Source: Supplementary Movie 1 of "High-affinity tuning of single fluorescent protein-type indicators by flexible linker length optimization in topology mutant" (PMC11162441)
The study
The authors rearrange existing genetically encoded calcium indicators, vary the length of a flexible linker between their two sensor parts and add mutations, aiming at tighter calcium binding. They test the indicators as purified proteins and in living cells.

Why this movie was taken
To compare redesigned and parental indicators in Dictyostelium discoideum, whose resting calcium is known to be very low (about 10 nM). Nutrient-starved populations on non-nutrient agar make and secrete the chemoattractant cAMP themselves; no stimulus appears to be added. Six panels: redesigned indicators on top (CaMPARI-nano, BGECO-nano, RCaMP-nano), each above its parent (CaMP2_F391W, B-GECO1, R-CaMP1.01). Green: CaMPARI type, dimmer when calcium rises. Cyan: B-GECO type (a blue indicator), and magenta: R-CaMP type (a red indicator), both brighter when calcium rises. The panels appear to show raw indicator intensity from separate populations. Confocal, 10x objective. Printed clock 00:00 to 13:10, read as min:s, about 10 s per frame. Scale bar probably 0.1 mm (from the matching figure).

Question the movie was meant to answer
Does fluorescence change over time and space in each population, and how do the upper and lower panels compare?

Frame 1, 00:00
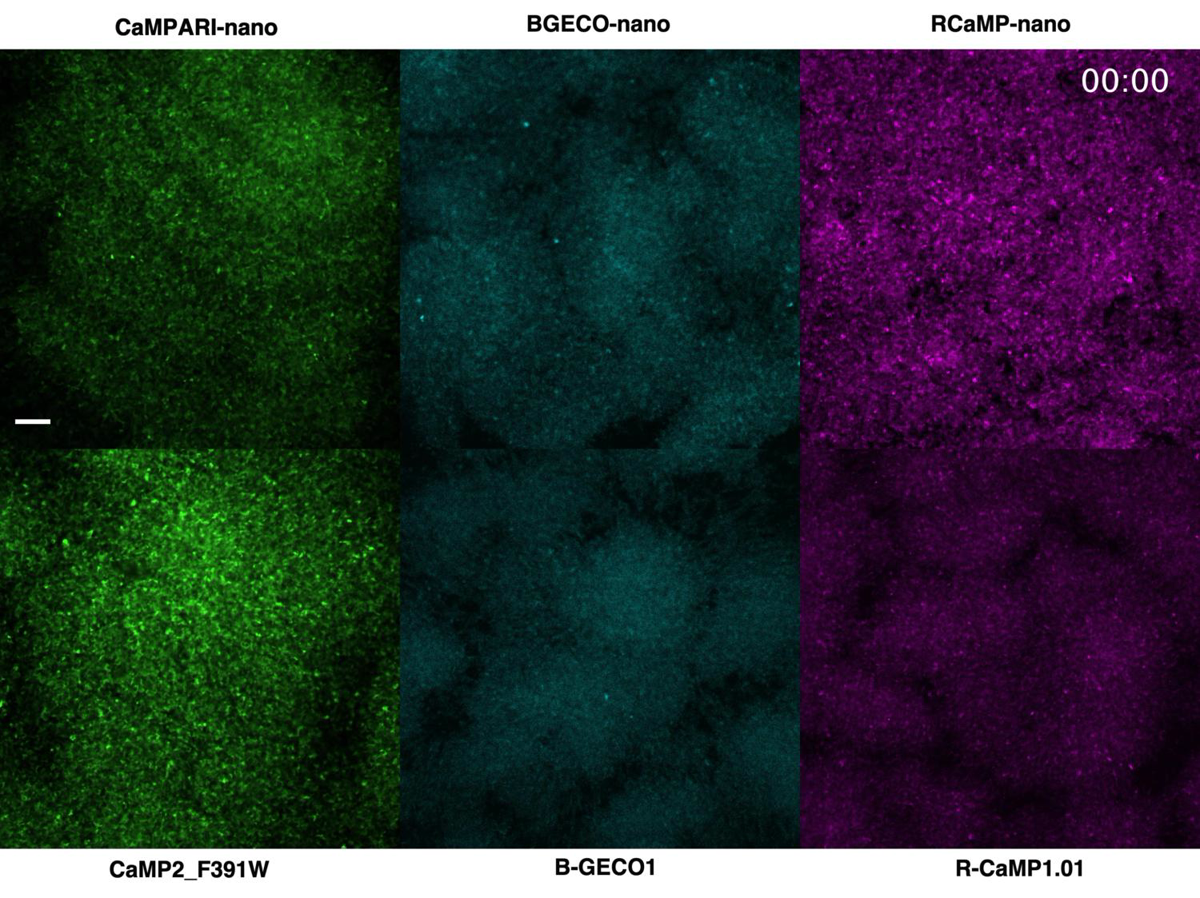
These are starving *Dictyostelium* amoebae switching from solitary feeding to collective development. In earlier work, a starved cell that senses cAMP makes and secretes more, then adapts while phosphodiesterase clears the signal, so cAMP travels through the population as waves about every five to six minutes and guides cells inward. Each pulse also briefly raises cytosolic calcium; cells lacking the channel protein IplA show no such calcium waves (PMC9300675). From a resting level near 10 nM, a small rise may fill little of a weaker indicator: CaMPARI2_F391W, the type behind CaMP2_F391W, half-fills near 110 nM (PMC6202339). A passing wave should dim the CaMPARI types and brighten the B-GECO and R-CaMP types.

At the start, all six populations are dense lawns of cell-sized specks broken by cell-poor gaps, with no streams or mounds. CaMPARI-nano cells already form faint concentric dim arcs, roughly 200 µm apart and centred near the bright sector, which could be bands of cells with raised calcium. The broad brighter regions in BGECO-nano and B-GECO1 could instead reflect cell density or focus, and one frame cannot show a wave. RCaMP-nano cells outshine their parent and CaMPARI-nano cells are dimmer than theirs, both expected if the new sensors hold more calcium at rest, but expression or imaging settings could do the same. Changes within each population will be the real test.

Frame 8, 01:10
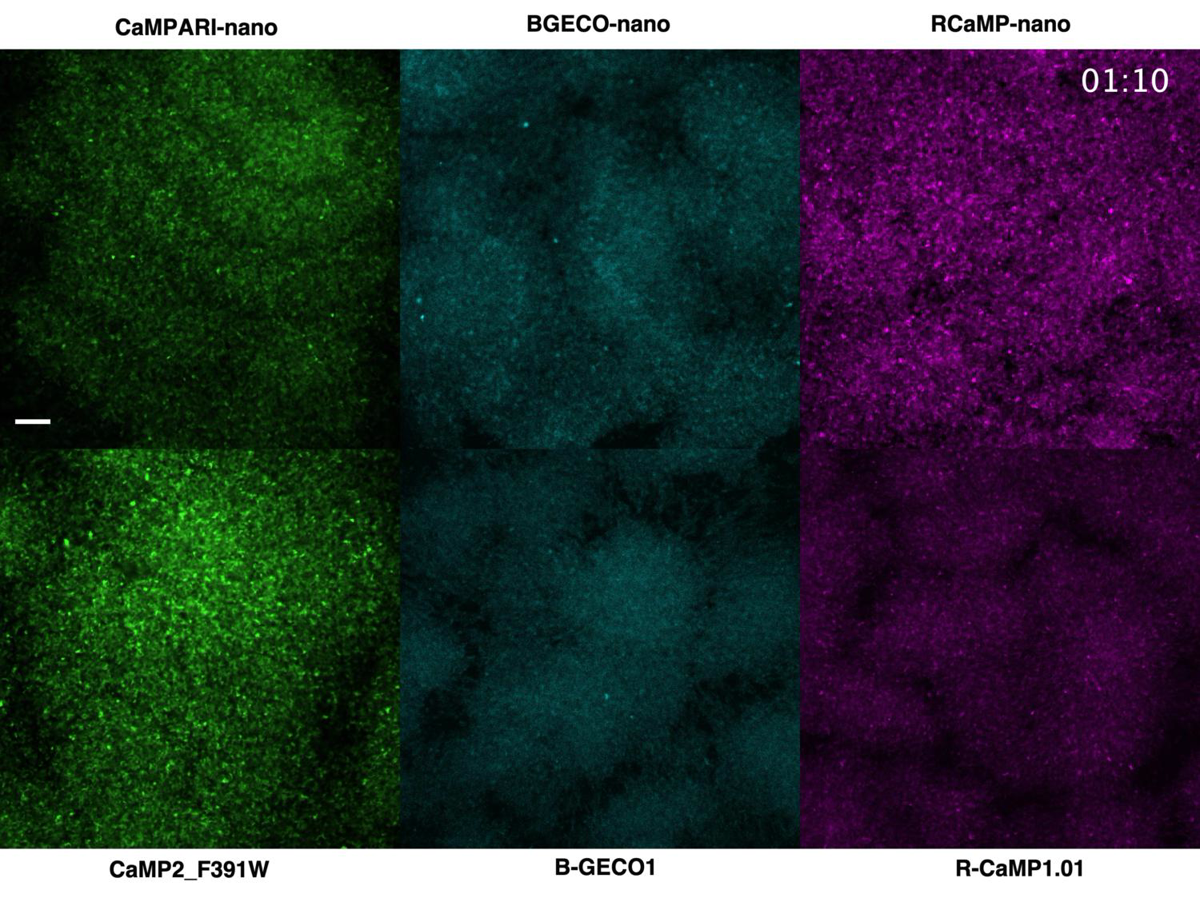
Calcium is travelling as fronts through all three redesigned-indicator populations. In BGECO-nano, a curved front moves outward across the central lobe, seen as the bright region reshaping into a slanting band, while a separate ring widens in the left lobe. In RCaMP-nano, a broad front runs outward from the right of centre; the middle of the lawn dims behind it as cells above, to the left and in the lower-left cluster brighten in turn. CaMPARI-nano's dim arcs, faint against the speckle, move outward from the bright sector, as calcium waves should look in a sensor that dims.

The larger cell-free gaps stay put meanwhile, and amoebae are known to crawl only about 10 µm per minute, so migration cannot carry these fronts. Neighbouring cells are probably raising and clearing calcium in turn as cAMP is relayed between them.

The parents differ. CaMP2_F391W cells carry a weak dim ring, about 300 µm in radius around their brightest zone, which also moves outward, so this parent seems to sense the waves with less contrast. In B-GECO1 the bright lobe brightens slightly around 00:40, but the whole panel is also rising in this first minute, so that is not yet a wave. R-CaMP1.01 keeps its pattern.

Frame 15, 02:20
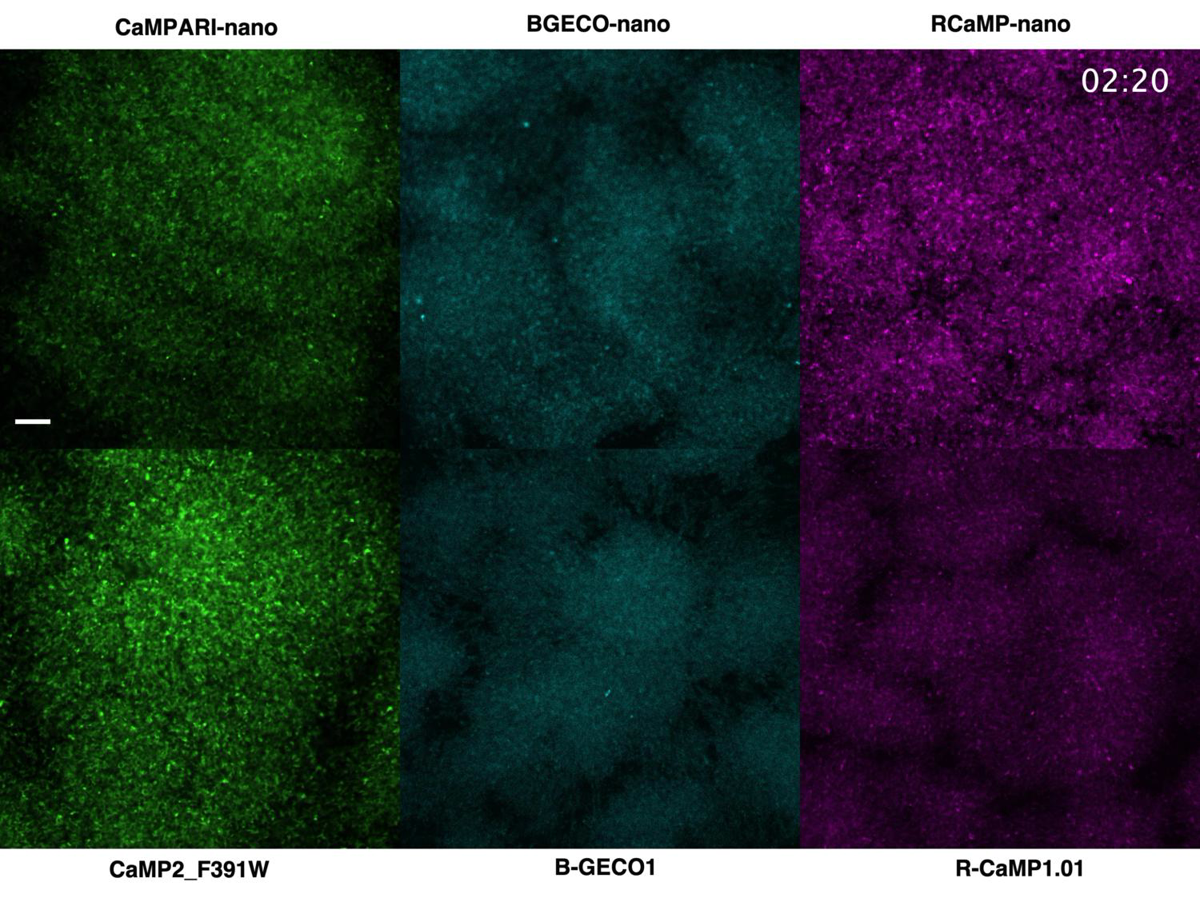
New calcium sources are firing behind the first fronts. In RCaMP-nano, a compact group just above the right-hand gap brightens at about 01:40 and opens into a small ring by 02:20, while the earlier front reaches the top and left of the field. A ring growing from a point is what a local cAMP source should give: the first cells adapt while their neighbours are recruited.

In BGECO-nano, the central front bulges toward the left lobe, whose own ring is spreading to meet it. Inside the front, the brighter rim in the upper-right lobe is a new inner arm that curls at its end, so this wave is probably a rotating spiral whose core lies between the central and upper-right lobes.

CaMPARI-nano's dim bands keep moving outward, one after another, from a curled innermost arm in the bright sector. That again suggests rotation.

Among the parents, CaMP2_F391W cells begin a new weak dim spot at the centre of their brightest zone around 01:30, already a ring by 02:20, as its older ring moves on. B-GECO1 and R-CaMP1.01 show no clear front. Less than half of the roughly five-to-six-minute cycle known from other work has passed, so a missed pulse cannot yet be excluded for those two.

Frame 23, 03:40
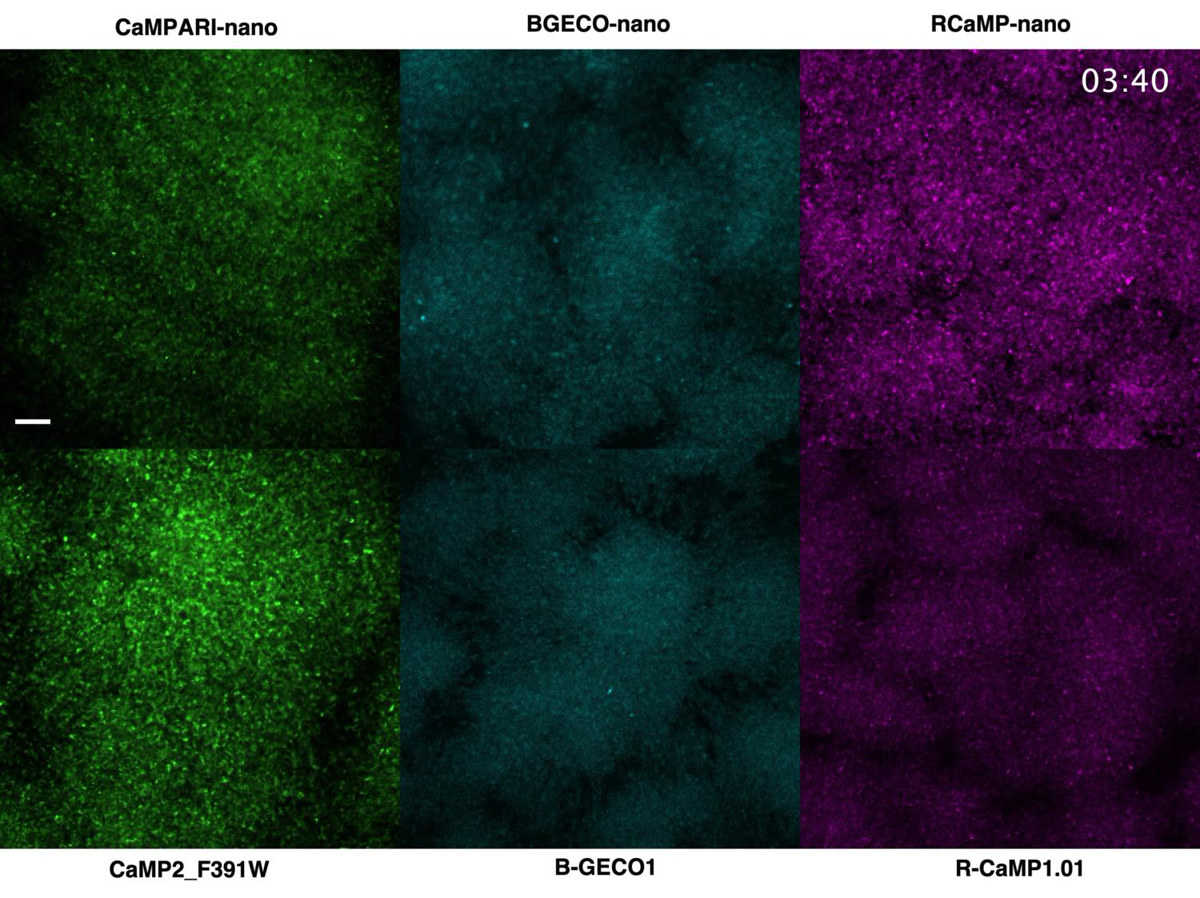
Calcium waves from two sources meet and cancel in the BGECO-nano cells. The left lobe's ring and the central lobe's front run into each other in the zone between the lobes from about 02:30 and neither passes through; the last active cells are left in patches above and below the meeting line, and these shrink. Mutual extinction is expected of a relay, because the cells behind each front have just fired and are still refractory. The bright core is the inner arm winding around its centre, and a new small hook appears in the left lobe by 03:30.

In RCaMP-nano, the ring from the group above the right-hand gap keeps widening at about 85 µm per minute, leaving dimmer, recovering cells inside, with part of its circle blocked by the gap. Cell movement is far too slow to do this.

CaMPARI-nano's dim bands travel outward at about 37 µm per minute, slower and closer together than the RCaMP-nano ring.

CaMP2_F391W's weak dim ring widens to a radius of roughly 160 µm, a second parental front with a clear direction. B-GECO1 and R-CaMP1.01 keep their patterns; a full cycle has not yet been observed.

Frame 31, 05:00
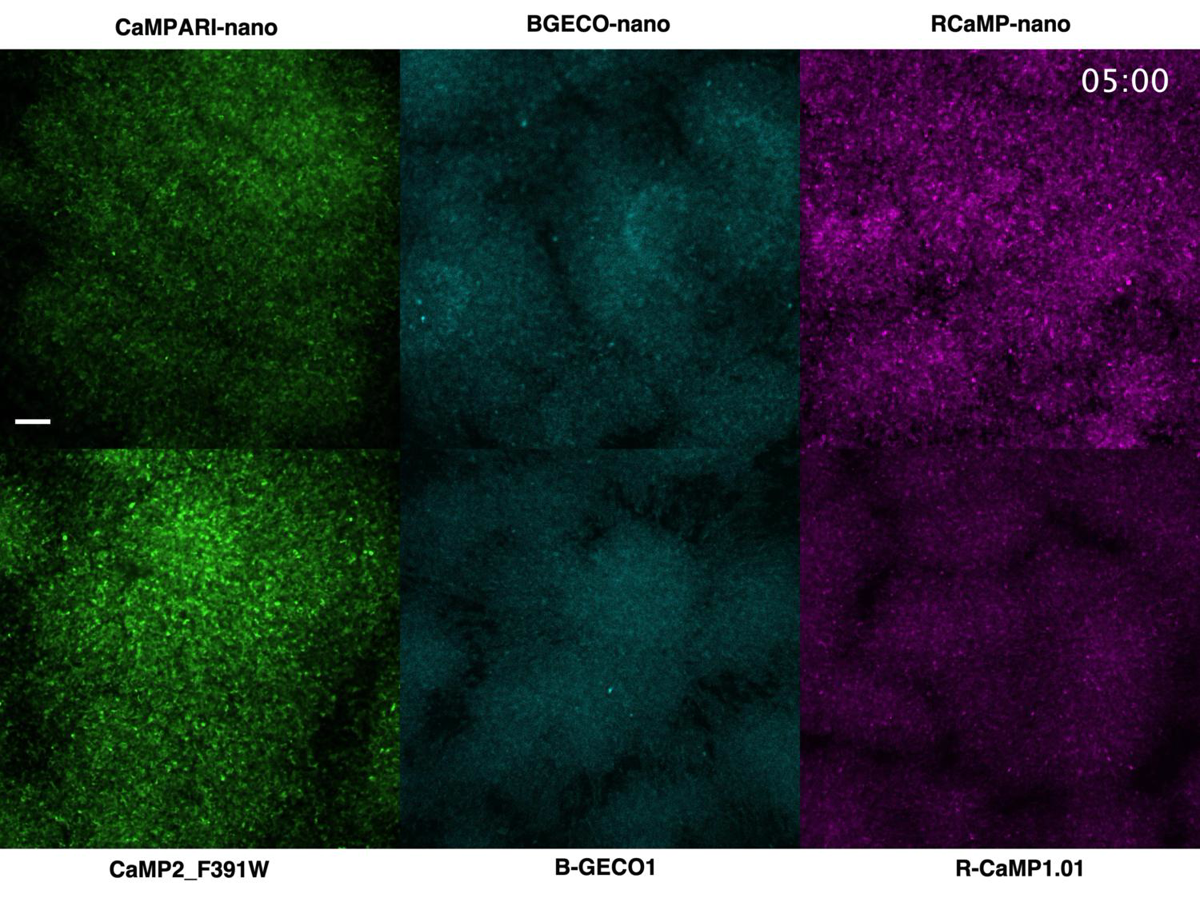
The BGECO-nano spiral is now plain: a hook in the central lobe and the bright arc in the upper-right lobe are the inner and outer parts of one arm. The tip has turned from below the core round to its left and toward the top since about 02:00, while the outer arm sweeps through the upper-right lobe, brightening and then releasing each group of cells. A spiral needs no pacemaker cell, because the wave keeps re-entering tissue that has just recovered. The small hook in the left lobe grows too, probably a second rotating wave whose core lies near the edge of the field. The patches left from the earlier collision have nearly gone.

In RCaMP-nano, the ring from above the right-hand gap spreads toward the centre. Two new groups fire ahead of it, one in the lower right corner at about 04:00, which becomes a small ring, and one at the left-middle edge at about 04:40. These are probably independent sources.

CaMPARI-nano's dim arms keep moving outward from a centre that is itself turning, in the opposite sense to BGECO-nano's.

CaMP2_F391W's weak ring widens to about 200 µm. B-GECO1 and R-CaMP1.01 still show no comparable arcs.

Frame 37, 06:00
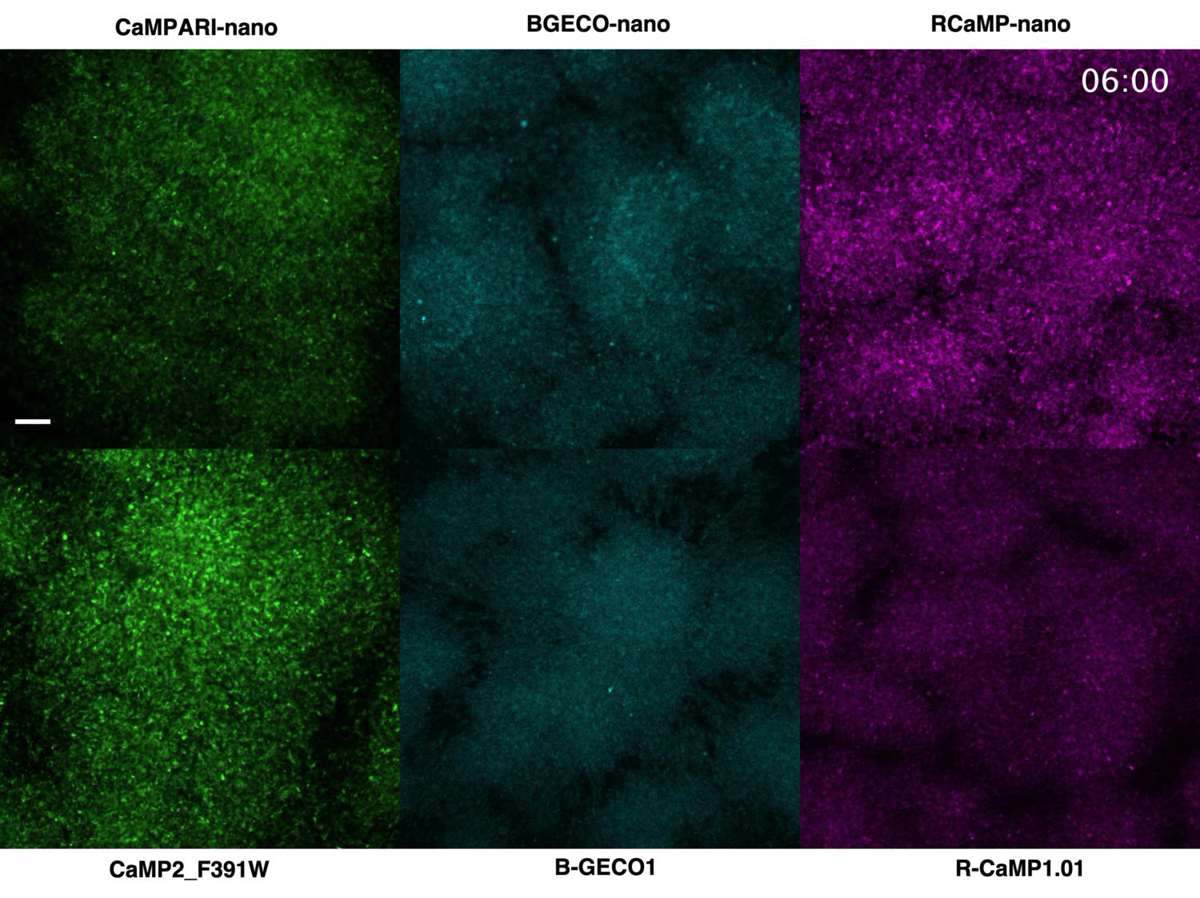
BGECO-nano cells relay calcium outward in both lobes. The hook in the left lobe opens into a wide curved front by 06:00, its rim advancing about 40 to 50 µm per minute while the gaps stay put, so new cells are being recruited at the edge, probably by cAMP from their neighbours. The front still curls at its inner end early in this minute, which fits a rotating wave better than a simple ring. The central arm winds on around its core and its outer part brightens the upper-right lobe again as it sweeps past.

In RCaMP-nano, the ring from above the right-hand gap has crossed the centre and reaches the lower-left cluster, which brightens towards 06:10, while the left-middle patch opens and merges with it. A continuous front therefore does link these groups.

CaMPARI-nano's dim arms pass outward in regular order. CaMP2_F391W's weak ring reaches about 230 µm, and a second small source begins dimming to its left from about 05:30.

In B-GECO1, a very faint bright disc, only 1 to 2 per cent, opens in the middle of the bright lobe from about 05:40. It may be the first wave this parent shows. R-CaMP1.01 stays steady.

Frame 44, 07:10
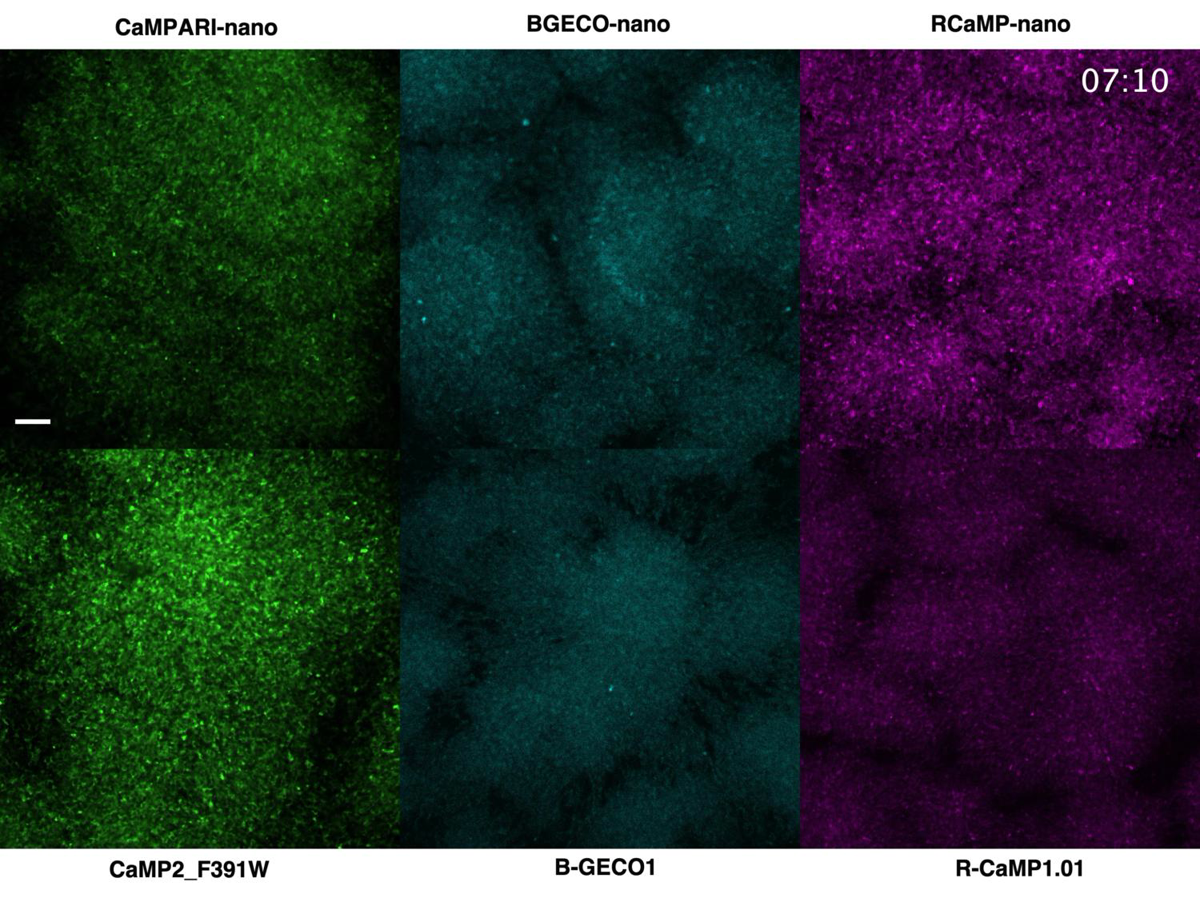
A second round of calcium firing begins in RCaMP-nano. The first ring breaks up as it reaches the left and upper edges of the lawn, with the lower-left cluster peaking at about 06:10 and then dimming. From about 06:50 the group just above the right-hand gap brightens again, the same cells that started the earlier ring near 01:40, so this site behaves as a repeating source. The cells between have had time to clear their calcium and recover.

In BGECO-nano, the left lobe's front keeps widening into a large, softer arc. The central arm swings round to the left side of its core, giving a slanting band much like the one at 01:10. That is close to a full turn of the spiral, about six and a half minutes.

CaMPARI-nano's dim arms continue outward. In CaMP2_F391W, the small left-hand source opens into a ring and fuses with the main weak front, as two relayed waves should.

B-GECO1's faint disc widens to a ring at the edge of the bright lobe by about 06:40, then fades. At 1 to 2 per cent it could also come from cells changing shape as they move. R-CaMP1.01 shows nothing comparable.

